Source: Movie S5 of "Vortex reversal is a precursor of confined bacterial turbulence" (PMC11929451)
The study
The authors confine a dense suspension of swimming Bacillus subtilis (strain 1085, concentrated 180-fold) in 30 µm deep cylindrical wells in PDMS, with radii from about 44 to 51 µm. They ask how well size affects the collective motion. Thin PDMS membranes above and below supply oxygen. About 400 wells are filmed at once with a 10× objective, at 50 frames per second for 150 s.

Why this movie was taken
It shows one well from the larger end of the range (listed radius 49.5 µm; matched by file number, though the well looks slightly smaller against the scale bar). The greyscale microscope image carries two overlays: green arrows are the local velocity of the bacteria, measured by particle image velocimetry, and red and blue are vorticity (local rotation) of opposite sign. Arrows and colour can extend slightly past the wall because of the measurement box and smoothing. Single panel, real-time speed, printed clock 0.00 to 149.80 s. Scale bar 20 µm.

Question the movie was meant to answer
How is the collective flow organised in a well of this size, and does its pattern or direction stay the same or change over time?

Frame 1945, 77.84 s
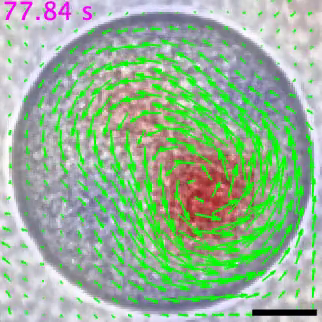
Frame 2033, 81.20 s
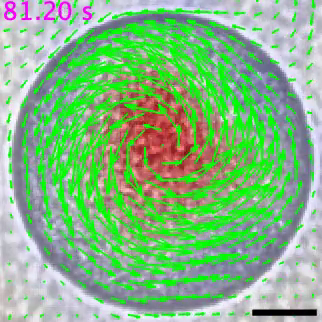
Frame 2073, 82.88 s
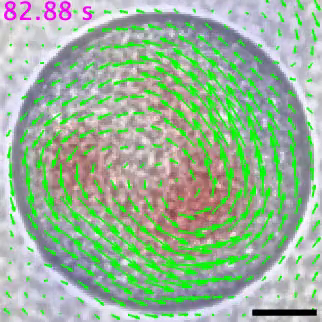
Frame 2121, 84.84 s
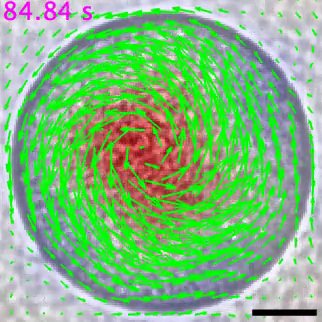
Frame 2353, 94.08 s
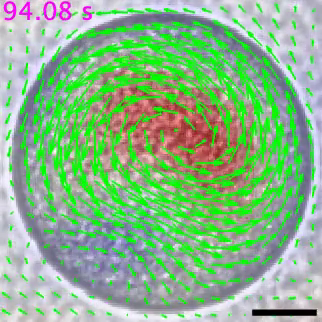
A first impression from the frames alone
Different disturbances travel with the flow at a similar rate, roughly 3.5-5 s per turn, in both handednesses. Seen, using timings in the notes: a slow rim sector moves about a quarter turn in about 1.1 s (77.6-78.7 s), and another moves a quarter turn or slightly less in about 1.4 s after 81.5 s. The long axis of the core turns about 60 degrees between 129.9 and 130.48 s. An off-centre core circles almost twice between 139.4 and 147.6 s, about 4 s per turn. Inference: these may be different faces of one rotating deformation of the vortex, with a rate set by well radius and circulation, rather than separate accidents. The vortex would then have an internal clock even though its reversals are irregular. The rates are rough, and one slow sector stayed nearly fixed from 78.7 to 80.4 s.

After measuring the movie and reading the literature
Vortex distortions circle with flow, no shared rate
In drops of swirling bacteria, off-centre and stretched vortex cores usually turn in the direction of the swirl, but they do not share one rate and mostly lose their phase within about a second, apart from a short run of regular circling in one well.

This drop of swimming bacteria turns as one vortex that sometimes reverses. Its spin history and size match the paper's reversing well of radius 46.7 µm, not the turbulent one. The first reader saw an off-centre core, a stretched core and a slow rim patch travel with the swirl in about 3.5-5 s and proposed one rotating deformation with an internal clock.

What argues against my own account comes first. The clockwise off-centre motion does show a weak return of correlation after 3.1-4.8 s (p=0.010), though the other hand of this well and the stable well do not. And the off-centre motion does not speed up as the core spins faster; if anything it slows, so simple carriage by the flow does not account for it. My calculation from the paper's eigenmodes predicts that it should hardly precess at all. No perturbation or simulation test of cause was made.

What is seen: the core makes two circuits at 139.4-147.6 s, 4.1 s each. Core, axis and rim keep step in only 1 of the 5 windows checked. Over the whole movie, disturbances move with the swirl in 71-74% of 354 frames and change sense with it. The average core turn is about 8 s. Core displacement and stretch rates are uncorrelated at the same instant, and the one-fold rim pattern turns about three times slower than the core. Phase memory is about 1 s, roughly a tenth of a turn. The reader's own refutation test is met for a shared clock; a brief, regular core orbit in one hand of one well remains possible.

The direction repeats in raw images analysed with my own velocimetry: 120 of 138 well-and-hand cases for displacement and 122 of 138 for stretch. A small, weak-spin well is mixed. Displacement outran stretch in 88 of 138, mostly in clockwise and smaller wells; 50 went the other way.

The best reading, at about 60%, is short-lived irregular deformations swept round by the circulation. This fits the stretch, whose rate rises with core rotation in the main well, better than the displacement. The paper, the only one I opened, holds the ingredients: an advection coefficient of 1.69 for this well and terms coupling each mode to spin. I found no mode phase or precession rate in the figures and passages examined. What remains new is a modest measurement: usual co-rotation, short memory, no shared rate.

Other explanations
1. One rotating deformation with an internal clock: about 3% for core, axis and rim sharing it; about 15% for an intermittent regular orbit of the core alone. For: 1 of 5 windows has all three in step; clockwise n=1 revival at 3.1-4.8 s (p=0.010). Against: no revival in 2 of 3 tests; core and rim n=1 differ about threefold; n=1 and n=2 rates uncorrelated.
2. Passive carriage at exactly the material rate (about 10%). For: sense and rough size. Against: core n=1 1.44±0.13 and n=2 1.09±0.09 against 0.87 rad/s in the stable well. PIV blur and depth averaging may lower the measured rotation; untested.
3. Deterministic weakly nonlinear rotation as in the paper's equations (about 7%). Against: near-zero predicted n=1 rate, itself unchecked against the authors' script.
4. Overlay or tracking artefact (under 5%). Against: sense flips with handedness and recurs with my own PIV on raw images. The authors' time filter is 0.04 s.
Confound for the n=1 trend: an off-centre core lowers vorticity at the fixed centre, so slow-core frames may simply be displaced-core frames; not separated.

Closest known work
PMC11929451 (source; the only paper opened). Same: wells, azimuthal modes, advection coefficient above 1 in this well, coupling of each mode to spin. Different: it treats amplitudes and reversals; left as new are phase direction counts, rates, coherence times and the lack of a shared rate. Seen only as search openings, not opened, so novelty against them is unchecked: PMC8112864 (bacteria in circular microwells), PMC6203773 (B. subtilis vortex lattice), PMC5095218 (rotating semen in an annulus), PMC8463610 (active vortex crystals). Six searches, open papers only.

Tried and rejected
Shared 3.5-5 s turn: rejected by whole-movie rates. Plain advection of n=1: counted against by its fall with core rotation. Outer-weighted n=1 moment mixes core and rim and was replaced, but a check surrogates still use it. Whole-field core rotation (about 0.4 rad/s) is likely underestimated by my PIV, so no ratio is taken from it. Optical flow ran out of memory; block cross-correlation replaced it. Vorticity scale set from Fig. 2A core; edge value -0.47 agrees with that figure. Not run: mode phases in the reversing simulation (the movie opened was a multi-vortex state), tracking of individual bacteria, and separation of core displacement from core rotation.

